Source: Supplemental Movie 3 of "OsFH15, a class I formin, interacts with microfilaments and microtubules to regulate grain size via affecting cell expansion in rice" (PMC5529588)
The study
The authors alter OsFH15 levels in rice plants, examine grains, cells and cytoskeleton, and test with purified proteins what OsFH15 does to actin filaments and microtubules. Formins are proteins known to act on actin; FH1 and FH2 are their two conserved domains.

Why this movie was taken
It is part of the purified-protein tests; there are no cells. Actin purified from rabbit muscle (0.7 µM, 15% labelled with Oregon-green, so actin appears green) is left to assemble and is filmed by total internal reflection fluorescence microscopy (TIRFM). Left panel: actin alone. Right panel: actin plus FH1FH2, a recombinant OsFH15 fragment containing both domains, made in bacteria and not fluorescently labelled; its concentration is not stated for this movie. Each panel has a printed clock, from 0 s to 1095 s. No scale bar is given.

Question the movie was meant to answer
How do the appearance, number and arrangement of actin filaments over time compare with and without FH1FH2?

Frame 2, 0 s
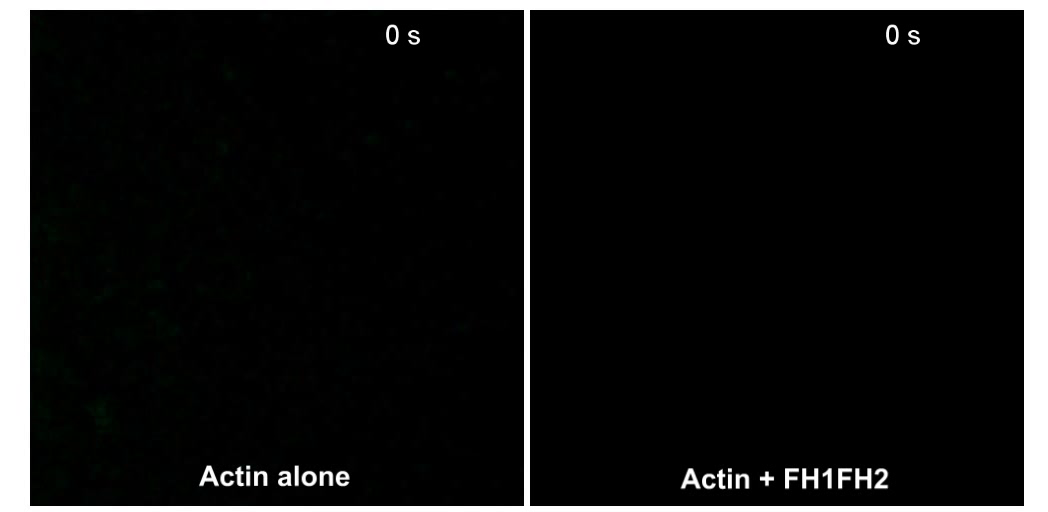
Purified actin is about to build filaments from monomers. Actin monomers must first form a nucleus of about three subunits, which is unstable and slow to assemble. Once that exists, the filament grows mainly from its fast barbed end for as long as free actin exceeds the critical concentration, which is about 0.1 µM at that end. At 0.7 µM, actin alone should therefore nucleate rarely but elongate steadily.

In other formins, paired FH2 domains stabilise nuclei and stay on the barbed end, often slowing growth, while FH1 recruits profilin-bound actin. No profilin is mentioned here, so that FH1 role is probably not being tested. Some formins also bind filament sides and bundle them. The comparison can show whether FH1FH2 changes how many filaments form, how they grow or whether they associate. Because FH1FH2 is unlabelled, its action must be read from the actin.

At 0 s, neither reaction has a resolvable filament: the actin-alone field holds only faint, diffuse signal, and the field with FH1FH2 is dark. Most actin is probably still monomeric, although TIRFM would miss small nuclei and filaments away from the glass. The slight difference in haze more likely reflects background than assembly, so no FH1FH2 effect can be claimed yet.

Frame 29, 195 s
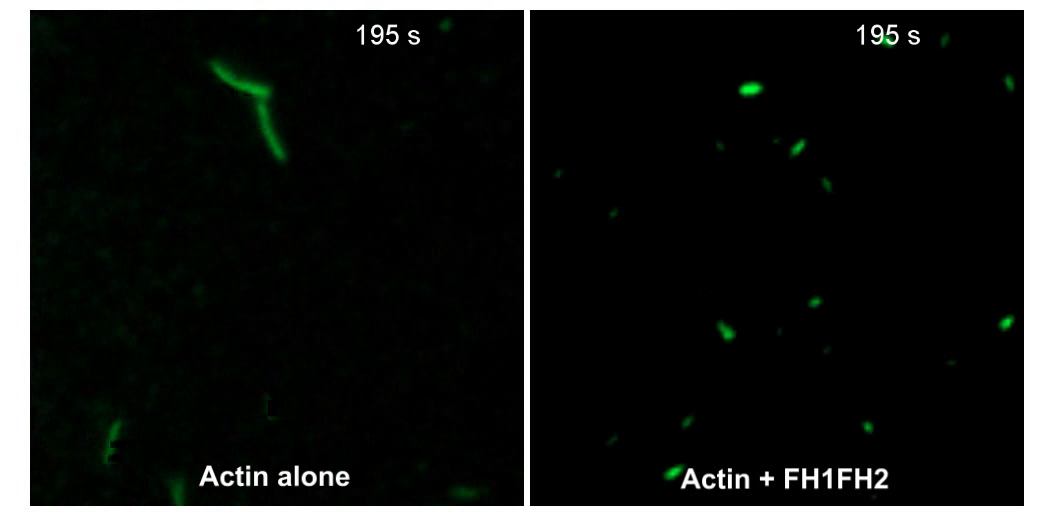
Actin alone now does what its slow nucleation predicts: a few nuclei have become filaments, and these keep elongating. Three are visible by 60 s and about five by 90 s, and the number barely rises afterwards, although short filaments drift in and out. From 90 to 195 s one upper filament lengthens by about a quarter, while its lower neighbour nearly doubles and swings about, probably held to the glass at one point. Their ends now meet at a kink, but contact alone does not show annealing.

With FH1FH2, actin starts later but keeps forming new assemblies: none is visible at 60 s, about three at 90 s, more than in the control by 135 s and about twenty by 195 s. This fits FH1FH2 stabilising nuclei. Each remains a short rod; FH2 on barbed ends could be slowing subunit addition, but control and rod ends do not yet differ clearly in speed. The first rods shift before settling, so some may have been captured from solution. Several brighten more than they lengthen, so early bundling or clustering is possible, but single filaments cannot be counted inside them and the panels' brightness may not be matched.

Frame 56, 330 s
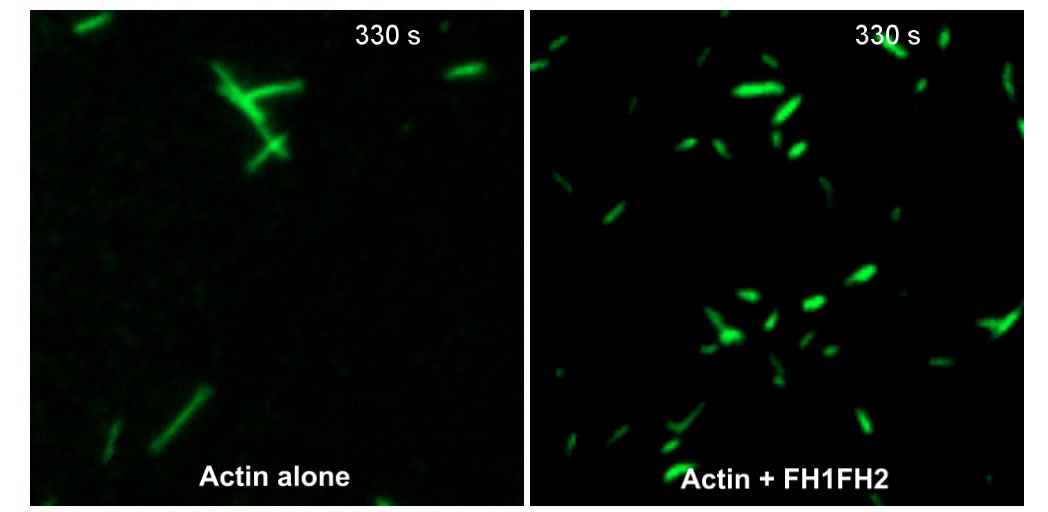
Nucleation still separates the two reactions: with FH1FH2, visible assemblies roughly double from about twenty to forty, while actin alone reaches only about nine or ten filaments. Several control filaments first appear already elongated, so some probably landed from solution rather than nucleating on the glass.

Elongation begins to separate them too. The uppermost FH1FH2 rod doubles in length and others also lengthen, but the fastest traceable rod end advances only about two-thirds as fast as the lower control filament lengthens, and most are slower. Slower barbed-end growth is therefore possible, although monomers shared among many ends could also shorten the rods.

In actin alone, the two kinked filaments overlap by 240 s and brighten there, then lie offset side by side by 300 s, so their contact was not annealing. Filaments that pivot and cross this freely suggest chance encounters. FH1FH2 rods mostly stay put, often brighter than single control filaments, and some become forked. This strengthens the bundling interpretation, although surface attachment or unmatched brightness could contribute.

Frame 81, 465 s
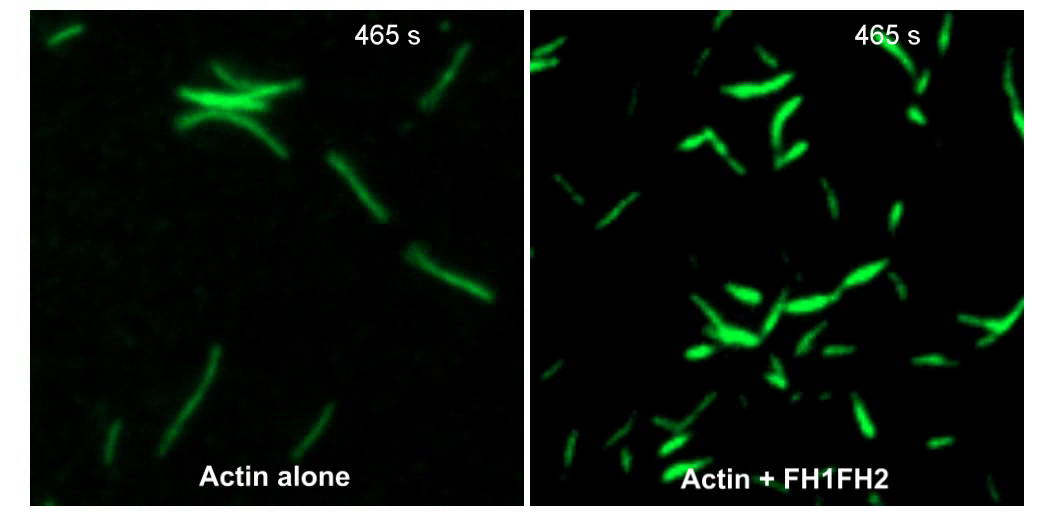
With FH1FH2, the balance shifts from starting filaments toward growing and joining them. About eight rods start on clear glass, against nineteen in the previous interval, and joins absorb some, so separate assemblies rise only from about forty to forty-four. Fewer starts probably reflect a shrinking monomer pool, but rods still lengthen, so free actin exceeds the critical concentration. Neighbours meet: two become one angled structure, and others touch almost end to end. An isolated, dim rod gains a brighter stretch along part of its length at about 360 s, which then extends past the old tip, as if a second filament had joined its side. This fits bundling. In other work, Arabidopsis formin AtFH1 moves from the barbed end to the filament side after nucleation, a property linked to its bundling (PMC3426786).

Actin alone still makes few filaments; several appear already long or lengthen abruptly, so they probably settled onto the glass. The lower, pivoting filament grows by about 40%, roughly twice as fast as most traceable rod ends. Another filament joins the upper group by 420 s, and the pile shines brightly before partly splaying, so brightness alone cannot prove bundling.

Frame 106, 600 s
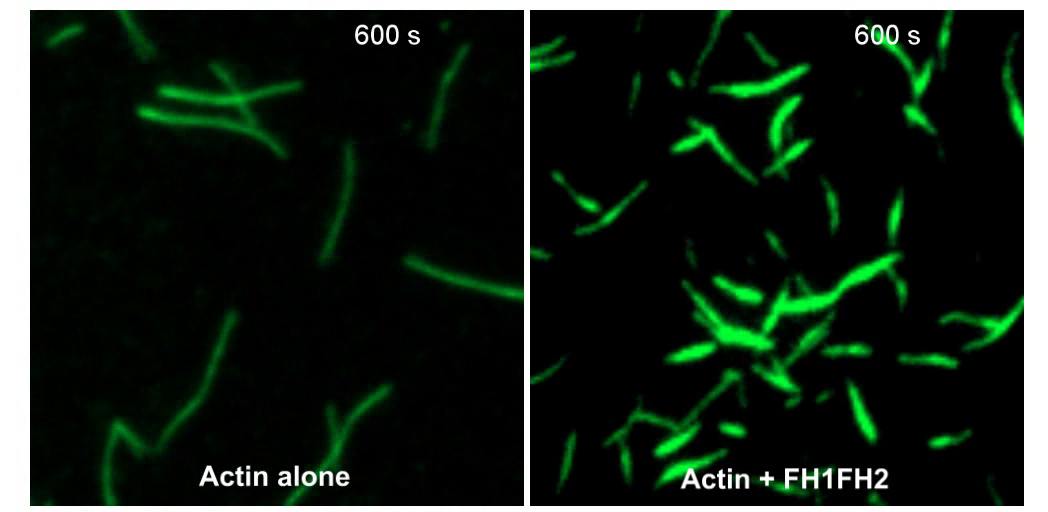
FH1FH2 now appears to hold together the filaments it gathers, whereas actin alone lets go of many contacts. The bright control cluster opens at 495 s, when one filament swings out of it while still touching at one end; by 525 s three filaments of ordinary single-filament brightness remain, merely crossing or touching. This supports the earlier view that they were crowded rather than cross-linked. The filament then seen along the upper edge is probably the one that left. Another control filament keeps swinging and bending about a point near one end, probably held to the glass there.

With FH1FH2, two neighbouring rods close their gap by about 510 s and remain one continuous structure. Other rods meet through growing tips, linking into branched clusters without their thick middles separating. Bundling is likely, though surface attachment could also limit separation, and the joins could be overlap or annealing.

Both reactions still elongate, so monomer remains available. Traceable control filaments grow by about a third or more; most rod ends advance at only about half their speed or less, which makes slower barbed-end growth more likely. Few new assemblies appear.

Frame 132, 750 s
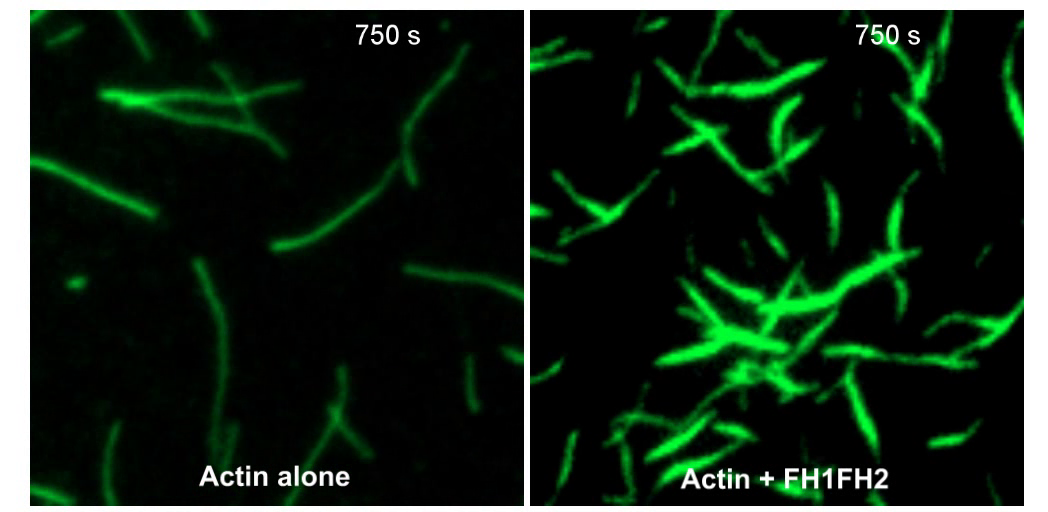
Filament polarity now shows in actin alone. In the upper pair, the ends on one side stay put while the opposite ends lengthen and look brighter. These growing ends are presumably barbed, with newer actin that has had less time to bleach. The pair's growing tips meet, part and overlap again, and the lower kinked structure comes apart into two filaments by 615 s, so these contacts remain reversible. A long, bright filament appears by 645 s, probably having landed.

With FH1FH2, several rods extend at both ends, usually unevenly, suggesting that they contain filaments of mixed polarity, though joins with neighbours could contribute. One isolated rod extends at one end only: its thin tip and thicker core advance the same way, as expected if its filaments lie parallel. The bright cores and thin tips differ from the control gradient, supporting overlap. Two rods separated end to end close their gap by 750 s, while the central cluster thickens and gains branches. Growth into established contacts now dominates over new assemblies. Most isolated rod ends still advance at roughly half the speed of the control tips or less, as expected if FH2 slows barbed ends, though monomer sharing may add to this.

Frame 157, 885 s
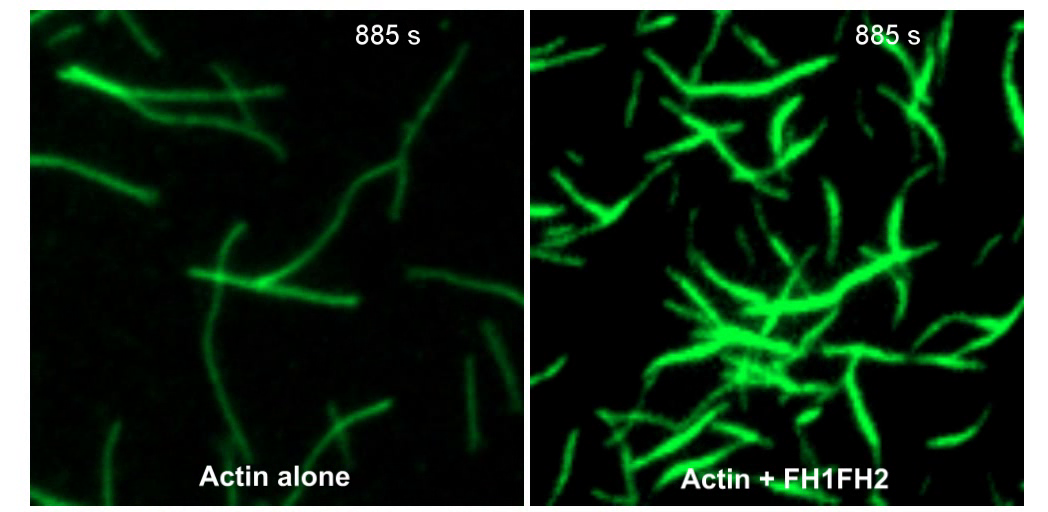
Actin alone still forms mostly transient contacts, even when its filaments line up side by side. In the upper pair, the growing ends cross as an X from 795 s, lie alongside each other by 855 s and bow apart at 870 s, so the bright overlap at 885 s looks like a bundle although no cross-linker is present. While they are apart, each tip is still brighter than its rear, which supports the polarity reading. A filament first seen at 780 s, already long and so probably landed, lengthens by about 30%. A neighbour touches it at 810 s, is free by 825–840 s and touches again by 855 s. Not every contact is brief: a crossing near the lower edge, present since 600 s, still holds, probably because both filaments are attached to the glass.

With FH1FH2, the rods hold their established junctions throughout, while thin tips extend and the central cluster gains fine branches. Several rods add little length, in one case where an end has met a neighbour, and few new assemblies appear. This persistence fits cross-linking by FH1FH2, probably along filament sides, but the lasting control crossing shows that attachment to the glass can hold filaments too.

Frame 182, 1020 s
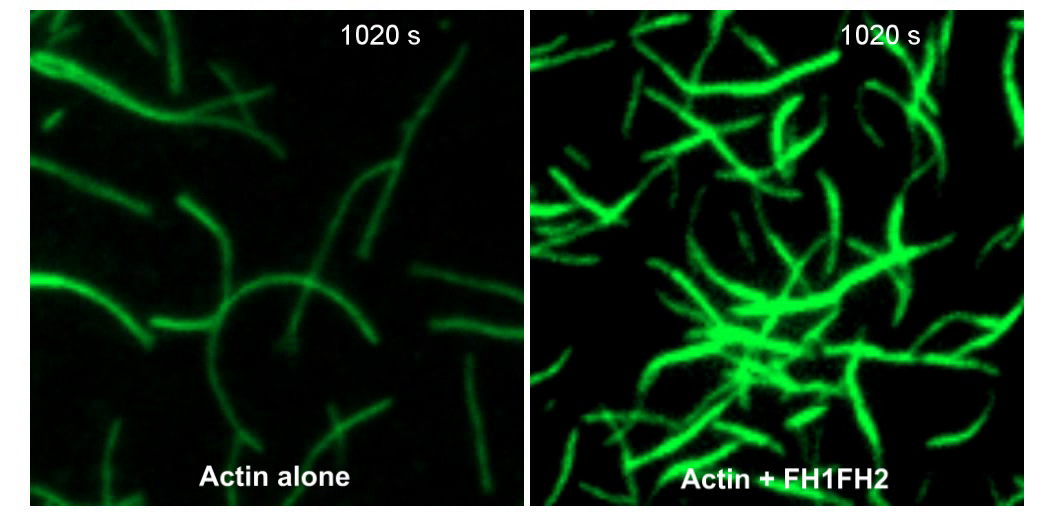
Actin alone keeps testing and releasing contacts, as expected without a cross-linker. The upper pair opens into a loop by 915 s, fans apart with a newcomer at 975 s, then crowds together again. A long, kinked filament lies along its neighbour at 900 s, then swings to cross it, while its other end stays on a second filament, so some contacts do last. Growth continues: a lower filament gains nearly 50%, almost all at one end, presumably barbed. Another filament enters at the edge by 990 s far too abruptly for elongation. A short filament arrives by 945 s and elongates as it drifts; by 1005 s it, probably, bridges that newcomer and an upright filament. At 1020 s it seems to continue a curved neighbour, but stays brighter than it, so the smooth join is probably contact rather than annealing.

With FH1FH2, the network barely rearranges. Junctions persist while thin, often curved tips extend, reaching toward neighbouring clusters, and few assemblies are new. Continued tip growth, now slower in some rods, means monomer is not exhausted. The stable junctions still fit side-binding and bundling, although glass attachment remains an alternative.

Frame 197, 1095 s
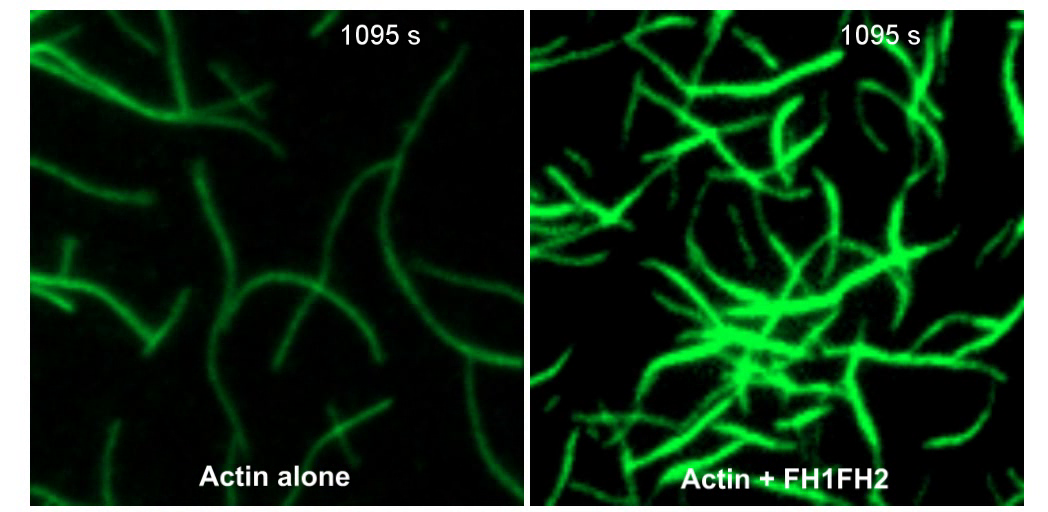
Actin alone ends as a sparse set of long filaments, many still mobile and exchanging contacts. The bright overlap at the edge splits into two by 1065 s. One of its tips then meets the short filament lodged against the upright one, which lets go of that junction by 1080 s and stays hinged to the tip. Its length barely changes, so this is probably an exchange of partners rather than a break. By 1095 s, two swinging free ends that were apart at 1080 s have become one smooth curve without a bright overlap, about as long as the two filaments placed end to end. This is the best candidate for annealing so far, but one final view cannot prove it.

With FH1FH2, the network keeps its junctions and thick middles, while a few thin tips extend and bridge neighbouring clusters. Overall, FH1FH2 gives many more assemblies and lasting, branched associations, fitting enhanced nucleation plus bundling. Most rod ends have also advanced at about half the speed of control tips or less since about 330 s, which supports slower barbed-end growth, although shared monomer could contribute. Glass attachment could add to the network's stability.

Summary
Actin must form an unstable nucleus before it can elongate, so actin alone made few filaments: about five by 90 s and nine or ten by 330 s, some probably landing already assembled. These grew steadily into long, mobile filaments, in some cases mainly from one end, presumably barbed. They crossed, overlapped and often separated; the bright cluster at 420–480 s released a filament and came apart by 525 s. A few contacts lasted.

With FH1FH2, actin first gave only about three assemblies at 90 s, then about twenty at 195 s, forty at 330 s and forty-four at 465 s. FH1FH2 probably stabilised nuclei, as other formins do. New starts then fell, and growth and joining dominated. Rods gained bright cores and thin tips, one visibly in steps, met their neighbours and built branched clusters by 600–885 s, whose junctions lasted to 1095 s. This fits FH1FH2 linking filaments along their sides, as reported for other plant formins (PMC3426786). Both reactions were still elongating late, so neither had exhausted its monomer.

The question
The movie answers largely. With FH1FH2, actin forms many more visible assemblies, clearly by 195–330 s. They begin as short, bright rods and become thick, tapered, branched structures that stay joined, whereas control filaments remain sparse, long and mostly separate (600, 885 and 1095 s). This supports enhanced nucleation plus bundling. Slower barbed-end growth is also likely: from about 330 s most traceable rod ends advance at roughly half the control speed or less. In the authors' companion movie with 0.4 µM actin, 40 nM FH1FH2 leaves about as few assemblies as actin alone, yet they stay several-fold shorter, so crowding of ends does not easily explain it. Their supplement describes this as barbed-end capping; here the rod ends still grow, so any block is partial. Assemblies are not filament counts, because single filaments cannot be resolved inside the rods, many of which saturate the display, and capture on the glass could add to the numbers. Unmatched brightness, glass attachment and a single unstated FH1FH2 concentration also limit the conclusion.

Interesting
First, several FH1FH2 rods extend at both ends, most clearly around 600–750 s, but one isolated rod grows at one end only. FH1FH2 may bundle filaments in either orientation. Confidence is moderate to low, because joining neighbours could look similar. Polarity-marked, two-colour filaments mixed with FH1FH2 would test this.

Second, FH1FH2 shows no early advantage: none against three at 60 s and about three against five at 90 s, before it overtakes by 135 s. Nuclei may form early but elongate too slowly to be seen, or need time to cluster or reach the glass. Confidence is low, because the darker panel may hide faint filaments. Bulk pyrene-actin assays across FH1FH2 doses, plus TIRFM with matched settings, would separate these possibilities.

Third, one lone, dim rod brightens along part of its length at about 360 s and then extends, and the central cluster gains fine branches between 600 and 1095 s. FH1FH2 on filament sides may capture passing filaments or seed new ones there; Arabidopsis AtFH1 moves to the side after nucleating and can nucleate from it (PMC3426786). I am confident of the additions but not of their origin. Labelled FH1FH2, with differently coloured actin added late, would show whether they arrive preformed or grow in place.

